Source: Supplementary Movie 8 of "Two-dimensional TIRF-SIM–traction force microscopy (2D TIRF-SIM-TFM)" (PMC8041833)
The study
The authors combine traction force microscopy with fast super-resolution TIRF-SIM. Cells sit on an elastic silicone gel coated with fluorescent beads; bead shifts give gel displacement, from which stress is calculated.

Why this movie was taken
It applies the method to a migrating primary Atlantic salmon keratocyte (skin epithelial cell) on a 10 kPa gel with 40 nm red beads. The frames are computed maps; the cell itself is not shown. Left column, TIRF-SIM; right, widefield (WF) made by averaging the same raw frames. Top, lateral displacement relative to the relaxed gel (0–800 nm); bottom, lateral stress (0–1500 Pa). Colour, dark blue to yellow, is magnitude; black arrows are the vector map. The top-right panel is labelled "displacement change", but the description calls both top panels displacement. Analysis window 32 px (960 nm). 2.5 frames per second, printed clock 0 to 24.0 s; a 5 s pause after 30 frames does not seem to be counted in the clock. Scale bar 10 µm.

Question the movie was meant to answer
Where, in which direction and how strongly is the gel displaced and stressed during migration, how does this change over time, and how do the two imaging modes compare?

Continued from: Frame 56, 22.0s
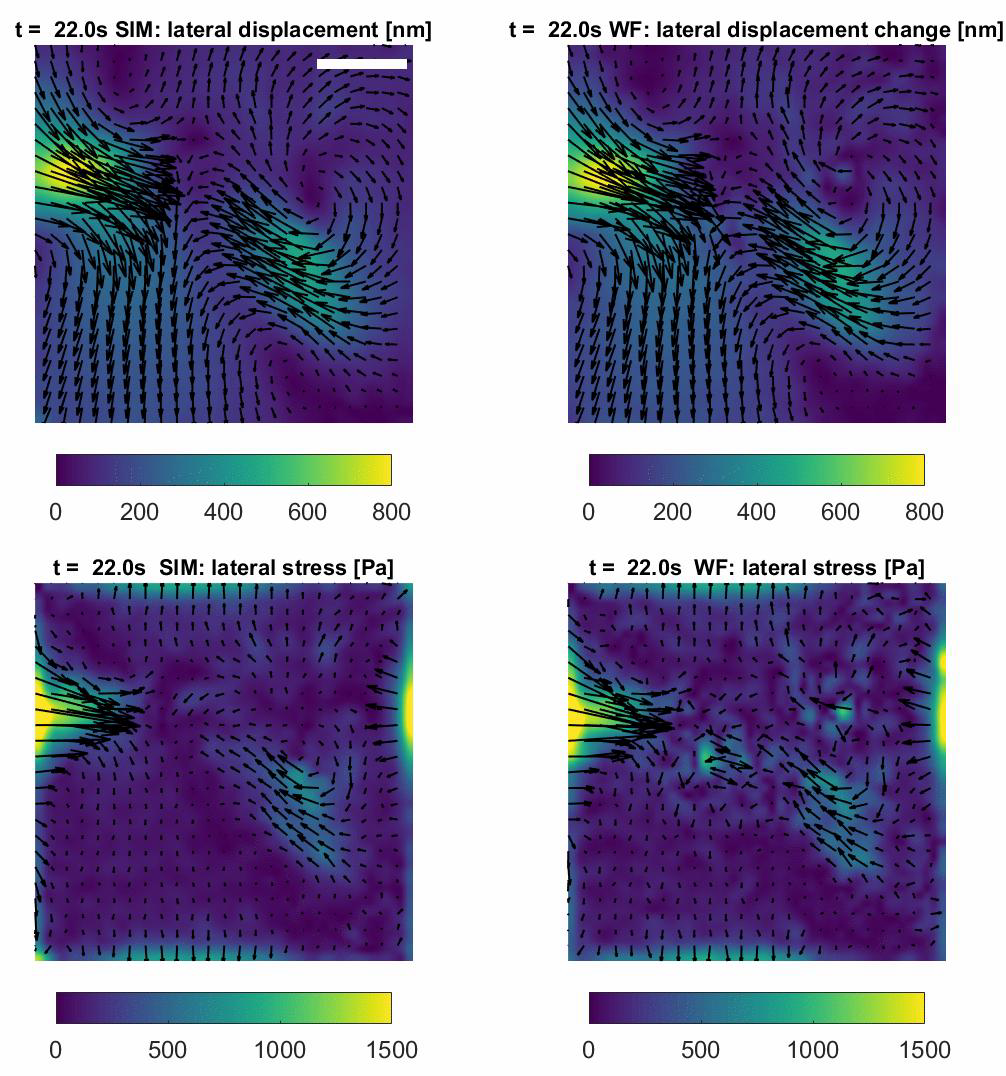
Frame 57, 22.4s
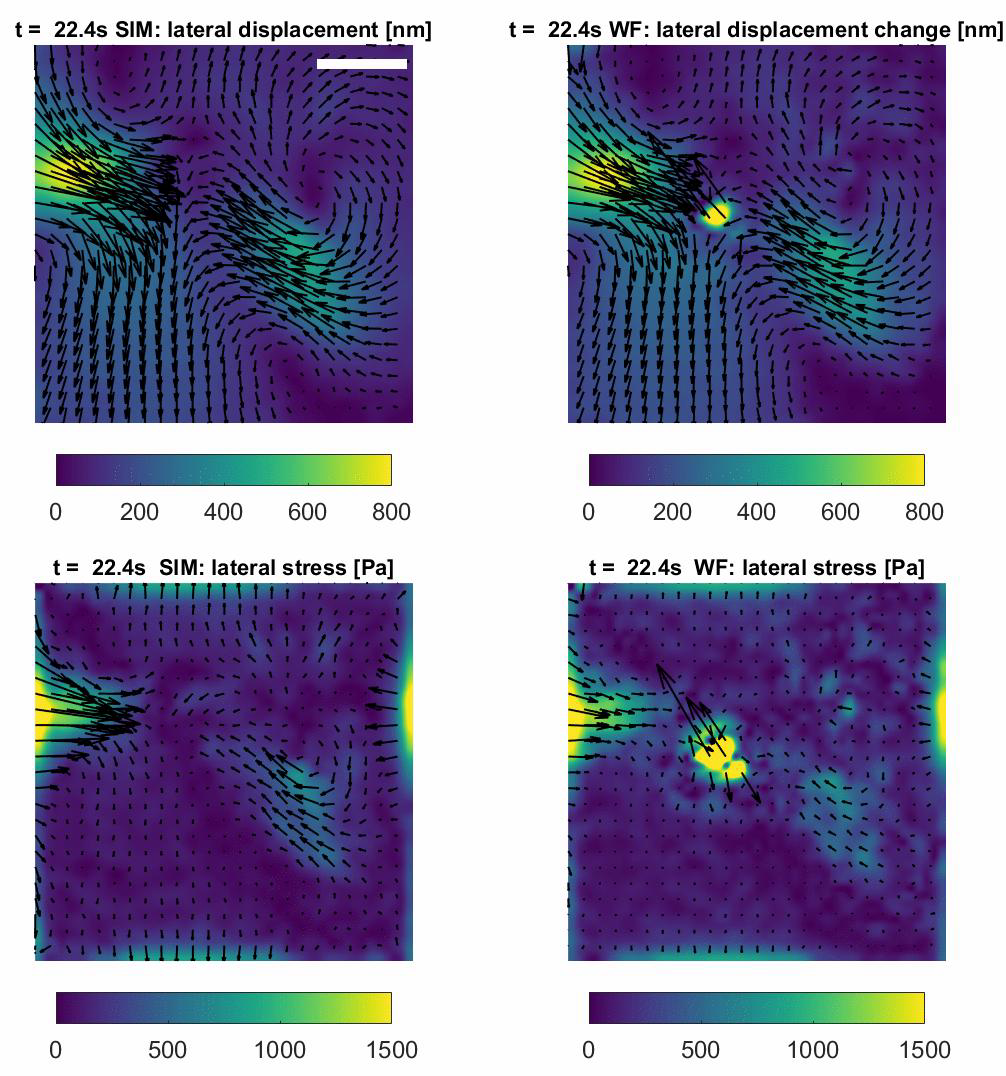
The keratocyte holds its pinch unchanged over this 0.4 s: in SIM, both grips keep the same position, direction and strength, at about 500 to 650 Pa over the core of the weaker one. Myosin tension and adhesion resistance therefore stay balanced on this timescale, and the slow forward creep and mild easing of load are too gradual to show in one frame.

Widefield instead reports gel moving by more than 800 nm in a spot about 2 µm wide between the grips, beneath the cell body, with a wider patch of stress above 1500 Pa pointing outward in opposite directions. Both modes come from the same raw frames, so a real pull this large should also appear in SIM, and the surrounding gel should deform. It does neither, so bead mistracking remains by far the likelier reading. The shorter widefield stress arrows elsewhere probably reflect rescaling to this outlier, since the colour-coded stress at both grips barely changes; the cell has not relaxed.

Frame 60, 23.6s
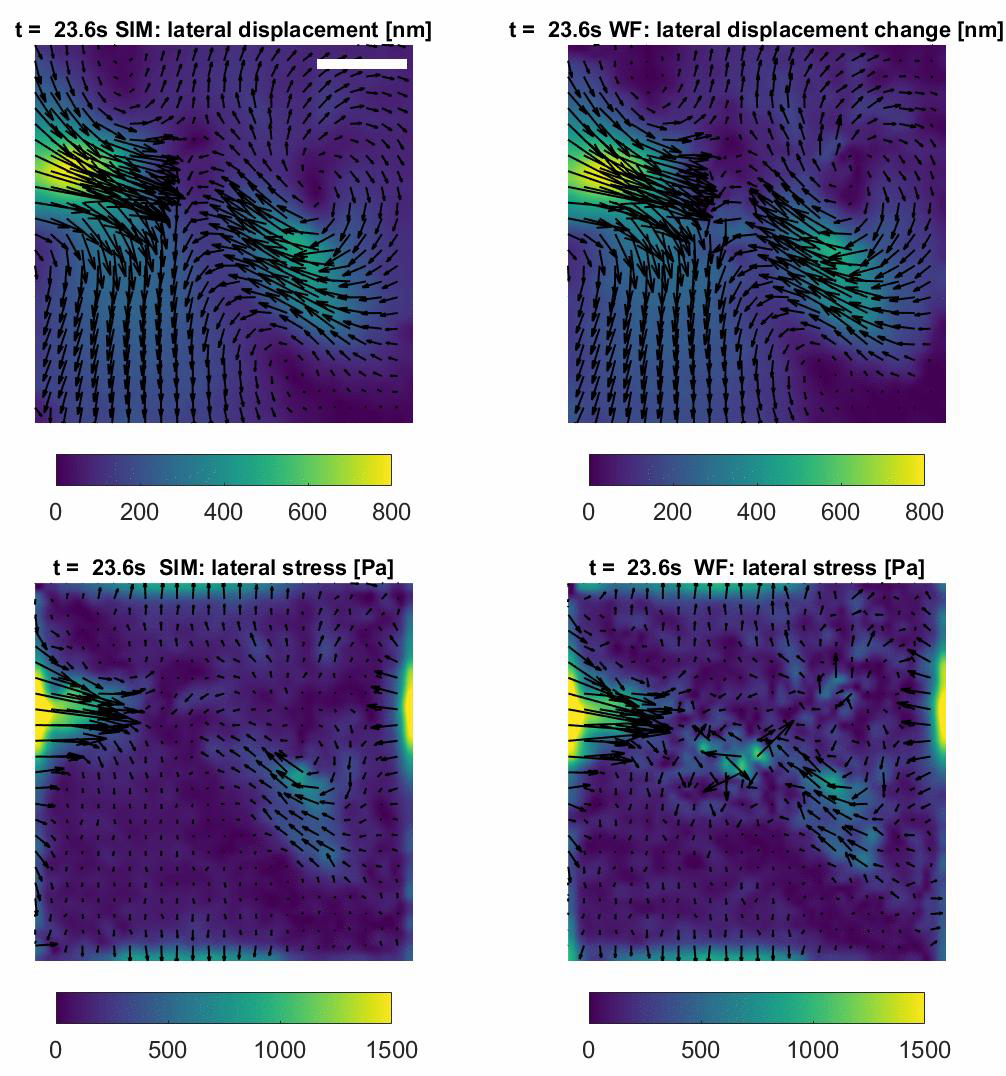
The keratocyte keeps its two-sided pinch through this last stretch, with myosin tension and adhesion resistance still nearly balanced. In SIM the weaker grip stays almost in place, drawing the gel inward by about 480 nm. Its stress is perhaps slightly more concentrated at the upper, inner end, peaking near 700 Pa. That agrees with the earlier handover of load from trailing to forward adhesions, but is too small to count as a new step. The stronger grip keeps the same displacement and nearly the same stress, so no further easing can be shown here.

Widefield's outlier between the grips changes direction from frame to frame, stays above 1500 Pa until 23.2 s and then drops to roughly 1000 Pa at 23.6 s, with no recoil in the surrounding gel and no SIM counterpart. A real adhesion releasing that much force should leave such a recoil. As it shrinks, widefield arrows at both grips lengthen again while the mapped stress barely changes, supporting arrow rescaling, not restored contraction.

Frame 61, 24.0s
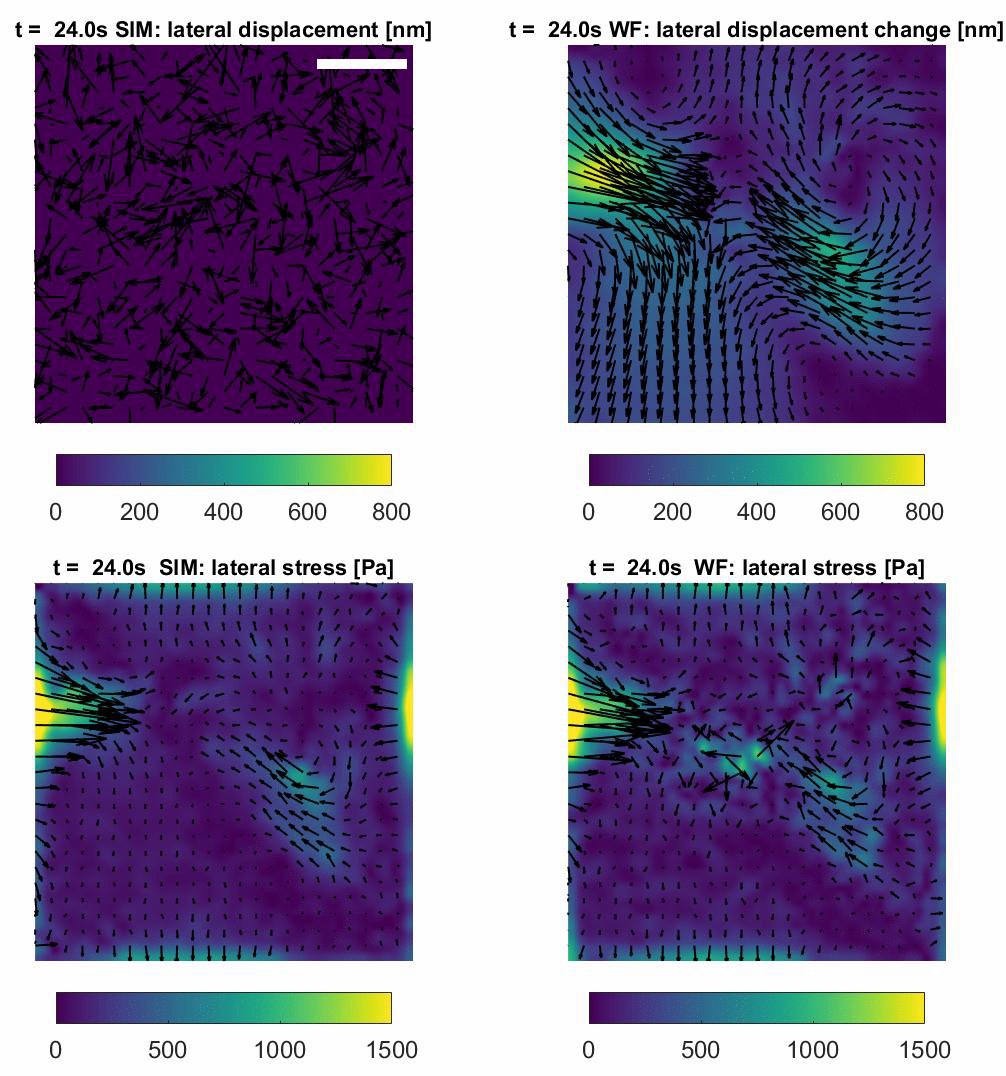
The keratocyte probably did not let go of the gel here, although SIM displacement falls everywhere from as much as 800 nm to nearly zero. The remaining arrows point randomly, as when tiny tracking errors in an unloaded gel are rescaled to visible length. Real release would require both grips to fail together within 0.4 s and the SIM stress, calculated from displacement, to vanish too; instead, the stress map still shows the pinch. The likeliest explanation is that the relaxed reference was compared with itself, or a similar processing slip.

The other three maps look identical to those at 23.6 s, even in the widefield specks that usually rearrange within 0.4 to 0.8 s. They are probably repeats, so they cannot independently prove that the grip persists. The last trustworthy state is therefore 23.6 s: sustained opposed traction, with the weaker grip slowly redistributing its load and no confirmed detachment.

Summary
The keratocyte probably turns myosin II contraction into traction through adhesions at its two flanks, pinching the gel between them. The companion recording of the same cell (Supplementary Movie 7) confirms that the grips lie under the ends of its crescent and that the cell crawls up the field, roughly across the line joining them, at about 0.13 µm/s including the uncounted pause. Throughout 0–23.6 s the stronger flank, at the left border, draws the gel inward by 700–800 nm, and the weaker one pulls back by 450–580 nm. The weaker grip advances by about 6.5–7 µm, roughly 0.24 µm/s, its lower end fading as its upper end takes load; the stronger one advances by only about 2–3 µm. The load also changes. At the weaker grip, displacement and stress rise, most clearly across the pause (peak about 450 to nearly 580 nm, 600 to above 750 Pa), then ease after about 16 s to some 480 nm, with peak stress back near 650–700 Pa. The stronger grip's stress also grows until about 16 s and eases after 20 s. No sudden recoil appears, so adhesions probably slip or hand over load gradually while contraction continues. The SIM displacement loss at 24.0 s is a processing error in a repeated frame. Sizes use the companion movie's scale; this movie's own bar would make them about 20% larger.

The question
Mostly answered. Displacement at both sites, and stress at the weaker one, show opposed inward pulls that creep forward with the cell and change in strength by about a quarter over 24 s of clock time. The stronger site is cut off, and its stress (near or above 1500 Pa) is mixed with border error: a mirror band on the opposite border follows it step for step. Its full force is therefore unknown. Both modes agree on the main sites, their drift and the rise and fall of load. SIM is smoother; widefield adds flickering specks that swing by hundreds of pascals where SIM varies by only tens or less. Many lie ahead of the leading edge, where no adhesion can pull; those appearing from 12.4 s lie under the cell body and reach beyond 1500 Pa. Both kinds are probably tracking failures. Without an independent standard, SIM's accuracy is not proven, and the 24.0 s frame cannot support the comparison.

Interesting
First, the weaker grip travels two to three times as far as the stronger one. The companion recording shows the cell's long axis turning by about 8°, the line between the grips by about 7°, so the cell is pivoting with its weaker side swinging forward faster. Adhesions on that side may slip more readily; its trailing end thins into strands like retraction fibres. I am confident of the difference, less of its cause. Imaging labelled paxillin and actin over minutes would test this.

Second, the weaker site's pull rotates steadily by about 11–13° in both modes, from roughly 45° upward at 0.0 s to about 33° at 23.6 s. Because the cell and the grip axis turn the same way by a similar amount, the contractile bundles may simply be carried round with the cell, without realigning inside it. My confidence in the rotation is high, in this cause moderate. Measuring stress angles beside labelled myosin II, with and without mild blebbistatin, would test it.

Third, the gel behind the cell stays displaced downward with little local stress, but this relaxes steadily from about 250 to 190 nm. Beads there move back by about 40 nm in the companion recording while those at the upper corners hardly move vertically, so part of it is real unloading, probably as the grips move away. The remaining offset could be passive elastic transmission, traction beyond the field or reference drift. A wider field containing undeformed gel would allow a force-balance check.

